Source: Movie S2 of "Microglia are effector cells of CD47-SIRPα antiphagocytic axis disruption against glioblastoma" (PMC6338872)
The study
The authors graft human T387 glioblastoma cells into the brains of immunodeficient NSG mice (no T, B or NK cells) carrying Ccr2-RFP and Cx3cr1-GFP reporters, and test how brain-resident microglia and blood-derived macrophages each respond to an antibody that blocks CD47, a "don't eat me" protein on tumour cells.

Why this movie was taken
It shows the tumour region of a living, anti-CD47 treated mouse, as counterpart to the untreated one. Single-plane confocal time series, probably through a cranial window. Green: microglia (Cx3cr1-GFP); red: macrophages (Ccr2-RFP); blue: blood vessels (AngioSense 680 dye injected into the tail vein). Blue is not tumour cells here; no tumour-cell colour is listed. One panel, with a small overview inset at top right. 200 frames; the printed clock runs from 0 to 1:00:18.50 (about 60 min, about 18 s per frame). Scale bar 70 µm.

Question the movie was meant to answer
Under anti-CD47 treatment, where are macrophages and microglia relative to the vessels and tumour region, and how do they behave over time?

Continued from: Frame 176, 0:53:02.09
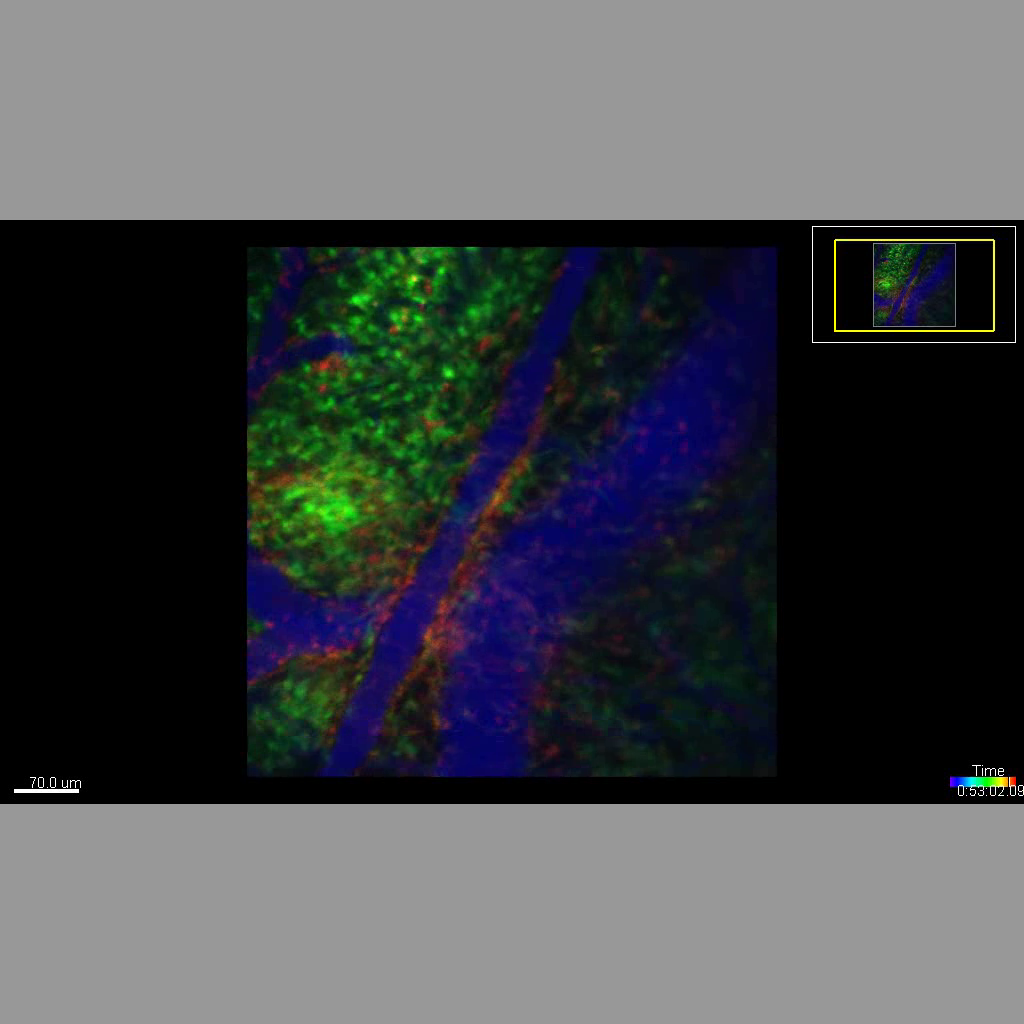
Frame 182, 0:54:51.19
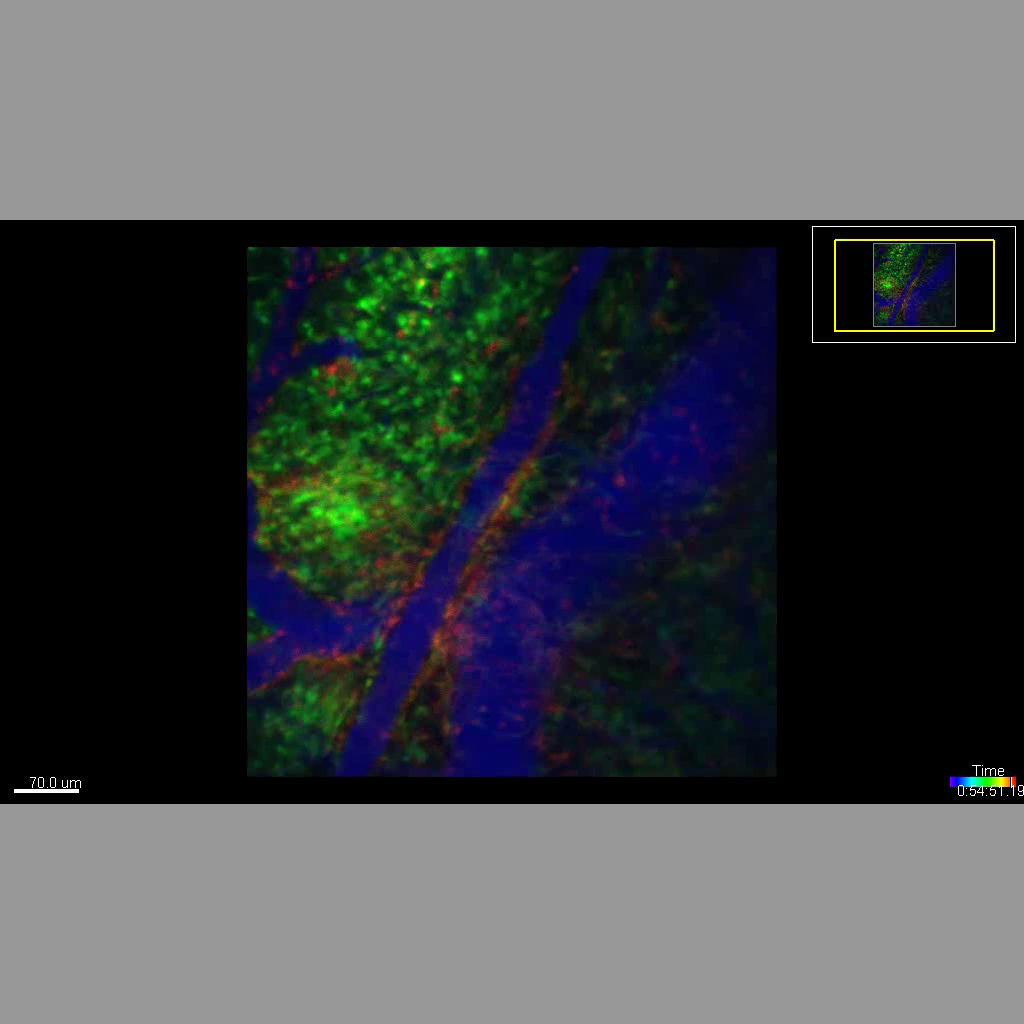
The brain is creeping back from its third jolt. The dense Cx3cr1-GFP cluster, the straight vessel with its cuff and the lower branch drift together by roughly 10 µm away from the narrow-vessel side. This resembles the slow return after the first jolt. About halfway through, another brief twitch kinks the straight vessel where the lower branch approaches it, and has recovered by the next scan. Neither motion is migration.

Ccr2-RFP monocytes are most common in the broad vessel's upper arm in the first part of the interval, and several can be followed as they creep a few micrometres per minute along it, away from the lower part; fewer are left by the end. This fits cells crawling on endothelium in one direction, probably with the venous flow, though a small focus change could alter their number. The lower branch loses about a third of its spots; those that remain lie mostly toward the far wall, where the thin row persists. Cells may have crawled on or detached, or the plane may have moved off them. The upper-branch group has held for the whole 55 minutes, and no cell visibly crosses a wall.

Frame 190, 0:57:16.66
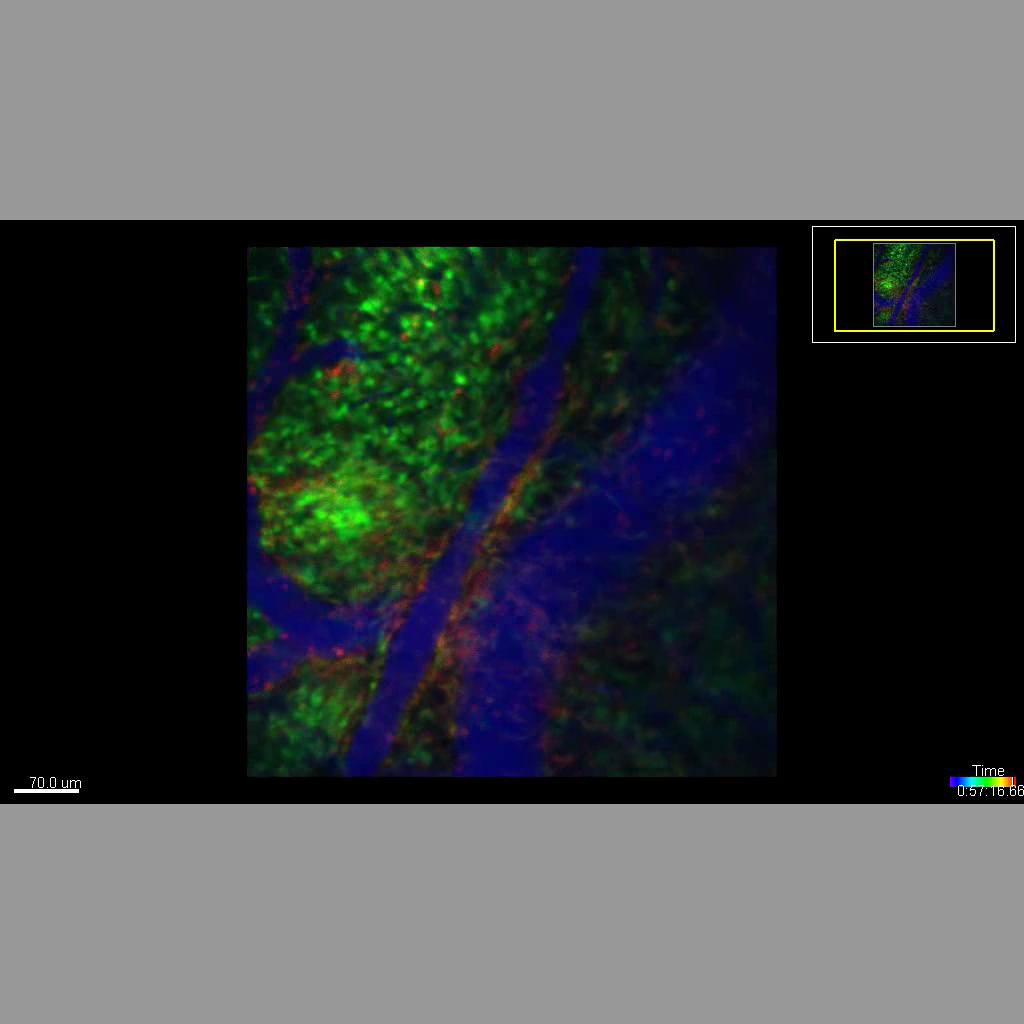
The phagocytes in tissue hold firm while fewer monocytes show in the vessels. In the broad vessel's upper arm, the sharper Ccr2-RFP spots of the last note fade over the interval, leaving fainter, scattered ones, whereas a hazy group persists beside the cuff. The lower branch now shows only about half the spots it held at its fullest, and its far-wall row dims slightly. Cells may have detached, crawled on or been carried off. However, Ccr2-RFP signal also falls by roughly 10% in fixed structures, including the cuff and the dense cluster, while Cx3cr1-GFP and vessel dye do not fall with it, so part of the fading belongs to the reporter's signal or its detection and not to cells leaving. The straight vessel's upper length also looks slightly narrower, so a small drift of plane may contribute; if it is an artery, mild constriction is possible, but one plane cannot separate the two.

The upper-branch group has now held for about 57 minutes, and the dense Cx3cr1-GFP cluster neither spreads nor disperses. The brain eases back by a further 6 µm or so. No cell visibly crosses a wall.

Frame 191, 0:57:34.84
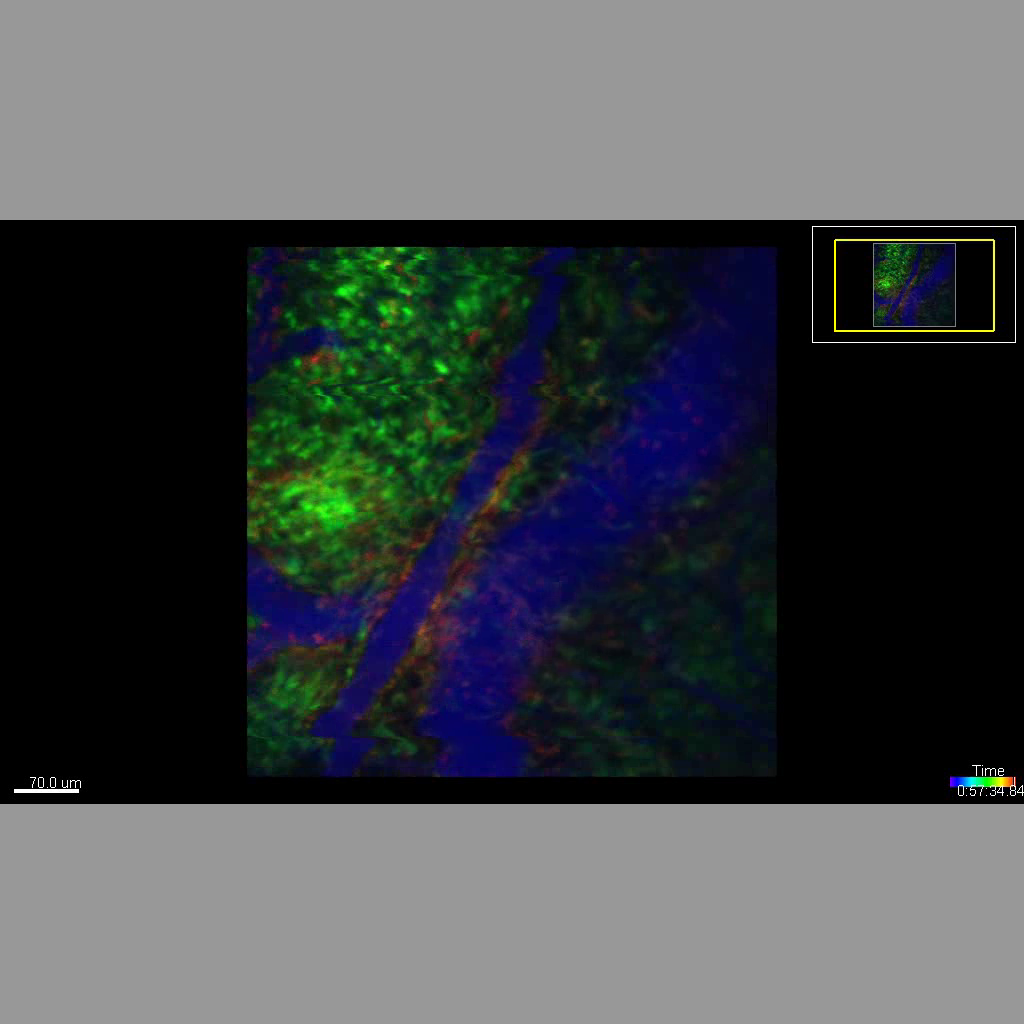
The brain jolts a fourth time, carrying the phagocytes and vessels together by roughly 25 µm toward the narrow-vessel side. Microglia, the dense Cx3cr1-GFP cluster, the cuff and the upper-branch group all shift similarly, so this is passive motion. Separate breaks high in the microglial field and near the lower edge suggest several twitches within one scan, probably a restless animal; the kinked vessels and smeared microglia there are scan distortion.

The jolt helps identify held monocytes. In the lower branch, about three bright Ccr2-RFP spots keep nearly the same spacing once the shared shift is removed, consistent with endothelial adhesion through this scan. In the broad vessel's upper arm, discrete spots are clearer again. Such rapid recovery suggests the fading in my last note was at least partly a depth effect, although newly tethered cells could contribute. Neither the cluster nor the cuff is reorganised, and no cell visibly crosses a wall.

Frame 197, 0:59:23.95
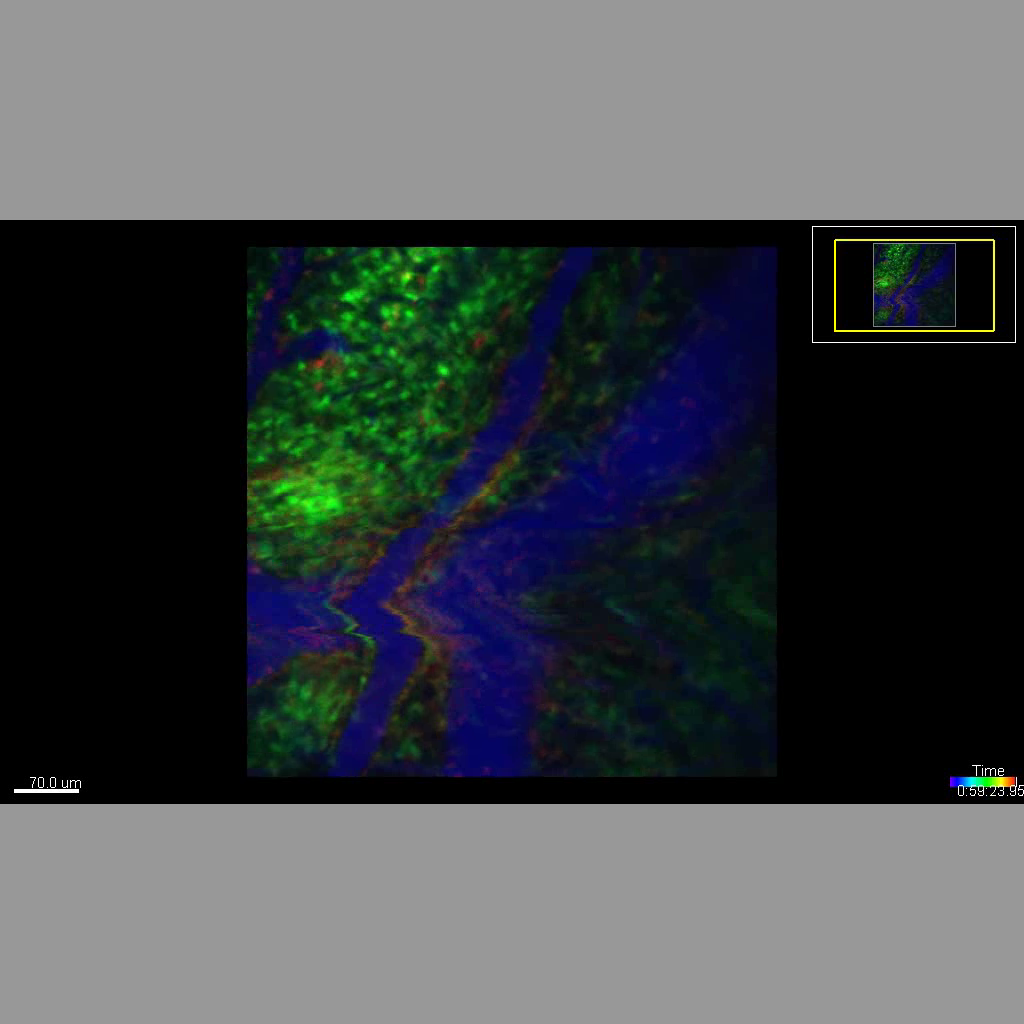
The phagocytes stay anchored while the brain creeps back from its fourth jolt, then twitches a fifth time. For about a minute and a half, the straight vessel, its cuff and the lower tissue drift by roughly 10 to 15 µm away from the narrow-vessel side, the same slow recovery as before. In the last scan, tissue at the lower branch swings by about 40 µm toward the narrow-vessel side and back before the scan finishes. The zigzag vessel and stretched cuff are scan distortion, not constriction or migration, and the flattened lower edge of the dense Cx3cr1-GFP cluster is probably the same.

Before the twitch, a few Ccr2-RFP spots in the lower branch stay close to their places over successive scans, consistent with monocytes held on endothelium; smearing then hides their fate. Spots in the broad vessel's upper arm become fewer again. Ccr2-RFP signal also keeps weakening in the cuff, the cluster and the upper-branch group while Cx3cr1-GFP does not, so fainter spots alone do not show that cells detached. The upper-branch group has held for about 59 minutes, and no cell visibly crosses a wall.

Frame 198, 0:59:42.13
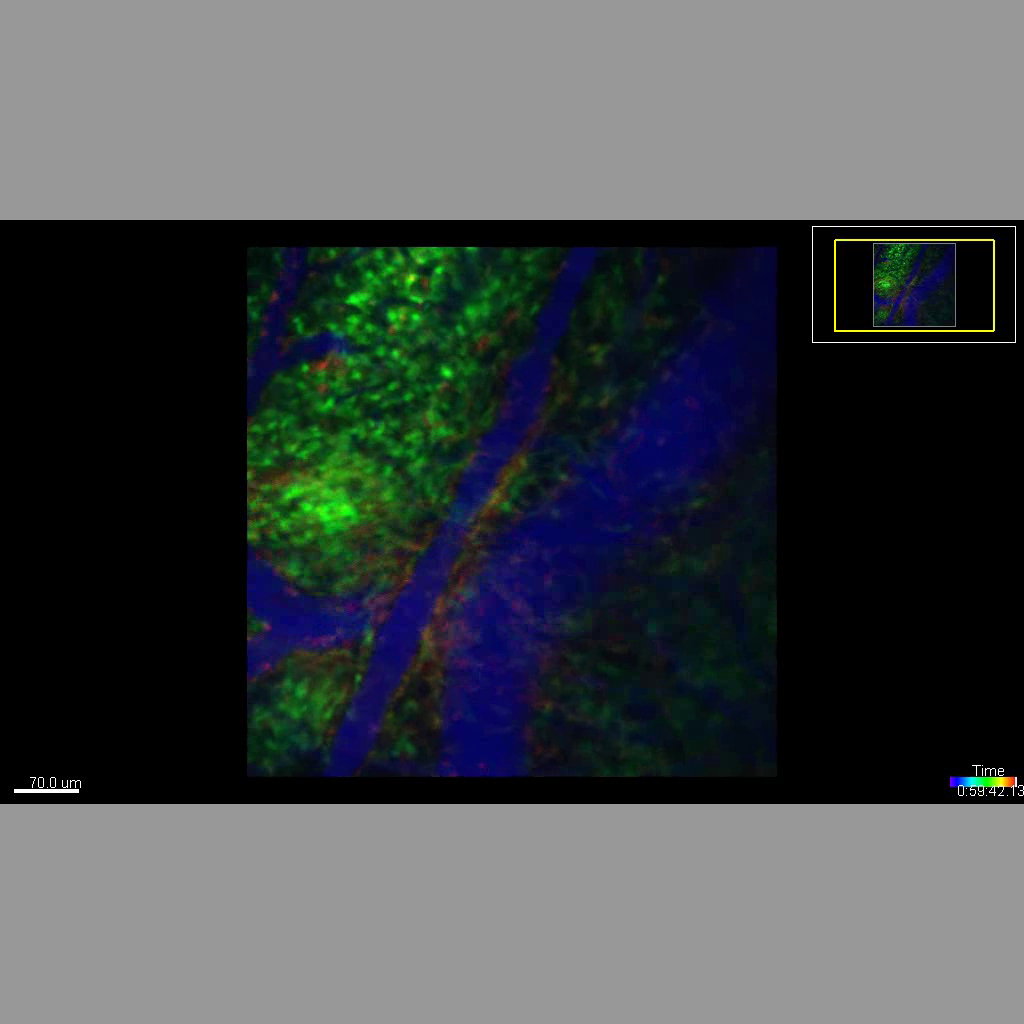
The brain recovers from its fifth twitch within one scan, and the phagocytes keep their arrangement around the vessels. The straight vessel runs smoothly again with its cuff along the same wall, and the dense Cx3cr1-GFP cluster regains its rounded lower border. This supports the earlier reading that the zigzag and flattening were scan distortion, not constriction or cell movement. The upper microglia and the upper-branch Ccr2-RFP group, which the twitch had also displaced, move back together by about 6 µm.

In the lower branch, Ccr2-RFP spots are distinct again, mostly along the wall farther from the cluster and near the straight vessel. Monocytes therefore still occupy this endothelium after the twitch, probably including some that stayed attached, but smearing in the last scan prevents matching individuals. A hazy group also remains beside the cuff in the broad vessel, and a few spots in its upper arm look clearer, which a small depth change could explain. No cell visibly crosses a wall.

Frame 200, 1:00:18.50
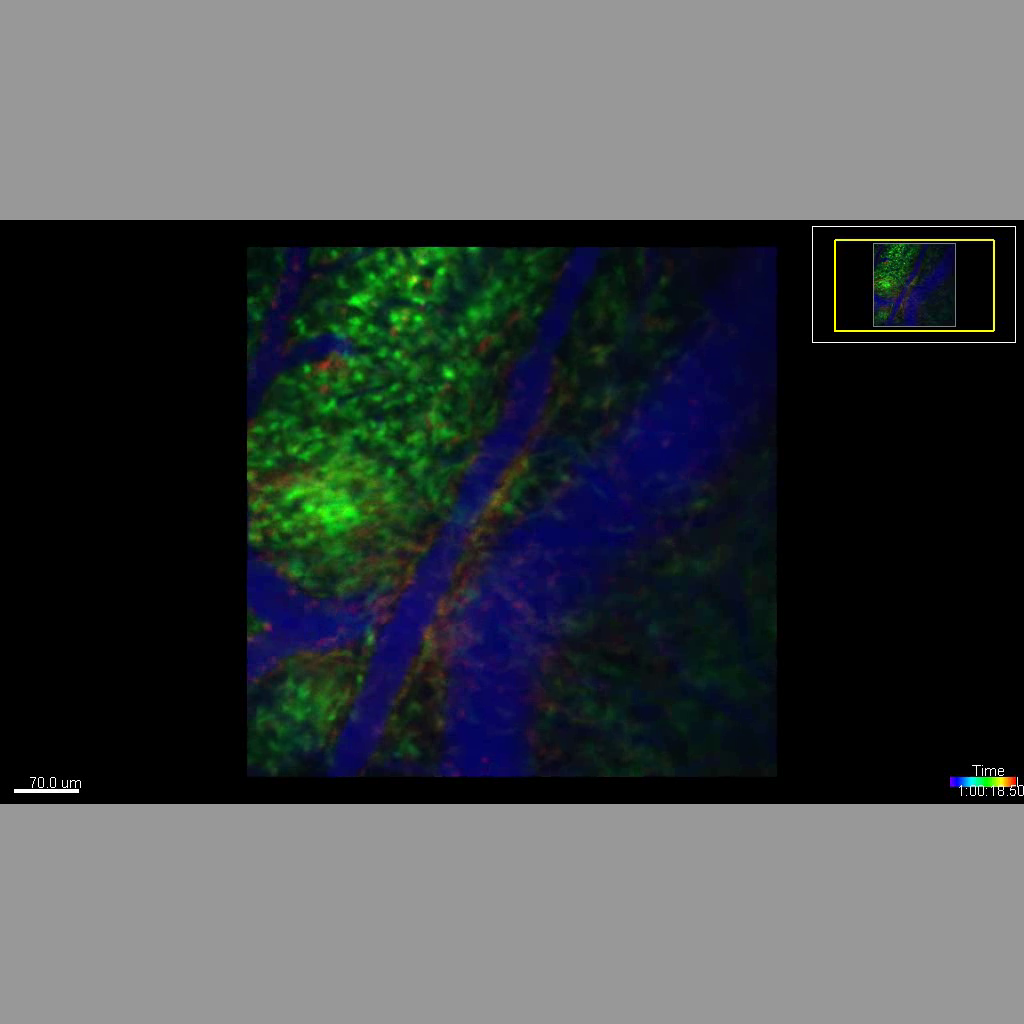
The phagocytes end the hour in much the arrangement in which they began it, with anchored populations in the tissue and around the straight vessel, and a moving monocyte population in the vessels. Over these last scans the whole field creeps by only about 2 µm away from the narrow-vessel side, continuing its passive recovery. In the lower branch, a Ccr2-RFP spot beside the small tissue wedge at its fork stays through all the scans, consistent with firm adhesion or a perivascular position, while other spots rearrange. The broad vessel's upper arm again shows few, faint spots.

The upper-branch group has held for the whole hour, and the cuff and dense Cx3cr1-GFP cluster keep their form. Ccr2-RFP signal is now about a quarter to a third weaker in all of them than it was some eight minutes ago, while Cx3cr1-GFP is undiminished, so this is probably bleaching or detection, not loss of macrophages. No Ccr2-RFP cell could be followed from a vessel into tissue, so any entry was probably rare, slow or outside this plane. Engulfment cannot be judged without labelled tumour cells, nor an anti-CD47 effect from one treated animal.

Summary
In this living, anti-CD47 treated glioblastoma graft, two phagocyte compartments behave differently. Cx3cr1-GFP cells, mostly presumed microglia, crowd the tissue and form a dense, rounded cluster that neither spreads nor disperses over the hour. Ccr2-RFP cells cuff the straight vessel, and a small group beside the upper branch holds from 0:00:00 to 1:00:18, so these are tissue macrophages or firmly held monocytes.

Ccr2-RFP spots in the other vessels mostly creep along the walls: those that move do so at about 4 to 7 µm per minute, while many stay put. Nearly all follow one path, from the upper branch and narrow vessel into the lower branch toward the straight vessel, and in the broad vessel from its lower part to its upper arm. That is what monocytes crawling on the endothelium of a converging venous tree would do. Spots in the lower branch multiply from about 0:43, peak around 0:48 to 0:53 and halve by 0:57. Changes of depth probably contribute, because the straight vessel's upper length seems to narrow by a third twice (by 0:22 and 0:46) and widens again around the jolts of 0:23:56 and 0:50:00. Late weakening of Ccr2-RFP in every structure, with Cx3cr1-GFP steady, is not cell loss.

The brain jolts at 0:23:56, 0:45:45, 0:50:00, 0:57:34 and 0:59:23, with smaller twitches at 0:51:31, 0:52:44 and 0:53:57, sometimes creeping back over minutes. Cells and vessels move together, so this is passive motion. No cell could be followed across a vessel wall.

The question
The movie answers the question partly. It is clear on location: at 0:00:00 and still at 1:00:18, Cx3cr1-GFP cells fill the tissue between vessels, while Ccr2-RFP cells concentrate along the straight vessel and are scattered among the microglia. Behaviour is clear at the vessels, where monocytes crawl or hold, but microglial processes are not resolved. The authors' legend points to active macrophage extravasation into the tumour bed. The cuff, the scattered tissue cells and the crawling fit stages around that process, but the crossing itself cannot be traced here; most, though not all, crossings of ordinary brightness should have been detectable.

Position relative to tumour cells, and their engulfment, cannot be judged because tumour cells are unlabelled. In the untreated companion movie, Ccr2-RFP spots creep along vessel walls at a similar speed, so crawling does not need CD47 blockade. The treated field shows about twice as many spots per vessel area and about four times as many moving ones, which agrees with greater monocyte recruitment but compares one mouse, one set of vessels and one depth with another.

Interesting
1. Monocytes crawl in one direction through the probable veins, but few lie within the straight vessel, and the few moving spots followed there go the opposite way, toward its lower end. Venous endothelium may selectively hold monocytes and flow may bias their path. One-way crawling is notable because patrolling monocytes elsewhere show a clear downstream bias only in arteries [PMC5742122]. Confidence is good for the motion and moderate for the cause, since flow direction is unmeasured and some cells could lie outside the wall. Volumetric imaging with flow measurement, venous markers and VCAM-1 or ICAM-1 blockade would test this.

2. The dense cluster's Cx3cr1-GFP peaks sharply at its core, whereas Ccr2-RFP is spread across it, so the balance shifts toward Ccr2-RFP at the rim (0:00:00, 0:54:51). Microglia may occupy a niche that macrophages enter slowly, or monocytes may gain Cx3cr1 as they mature inside. Confidence is moderate for the pattern, as GFP light may leak into the RFP channel, and low for the cause. Labelled tumour cells, P2RY12 staining and monocyte fate mapping would help.

3. Both reporters coincide along the cuff, which is strongest on the straight vessel's side facing the broad vessel. This may mark maturing monocytes or long-lived border macrophages in a shared perivascular space. Confidence is low, because separate cells may overlap. Z-stacks, CD206 staining and bone-marrow chimeras would distinguish these.

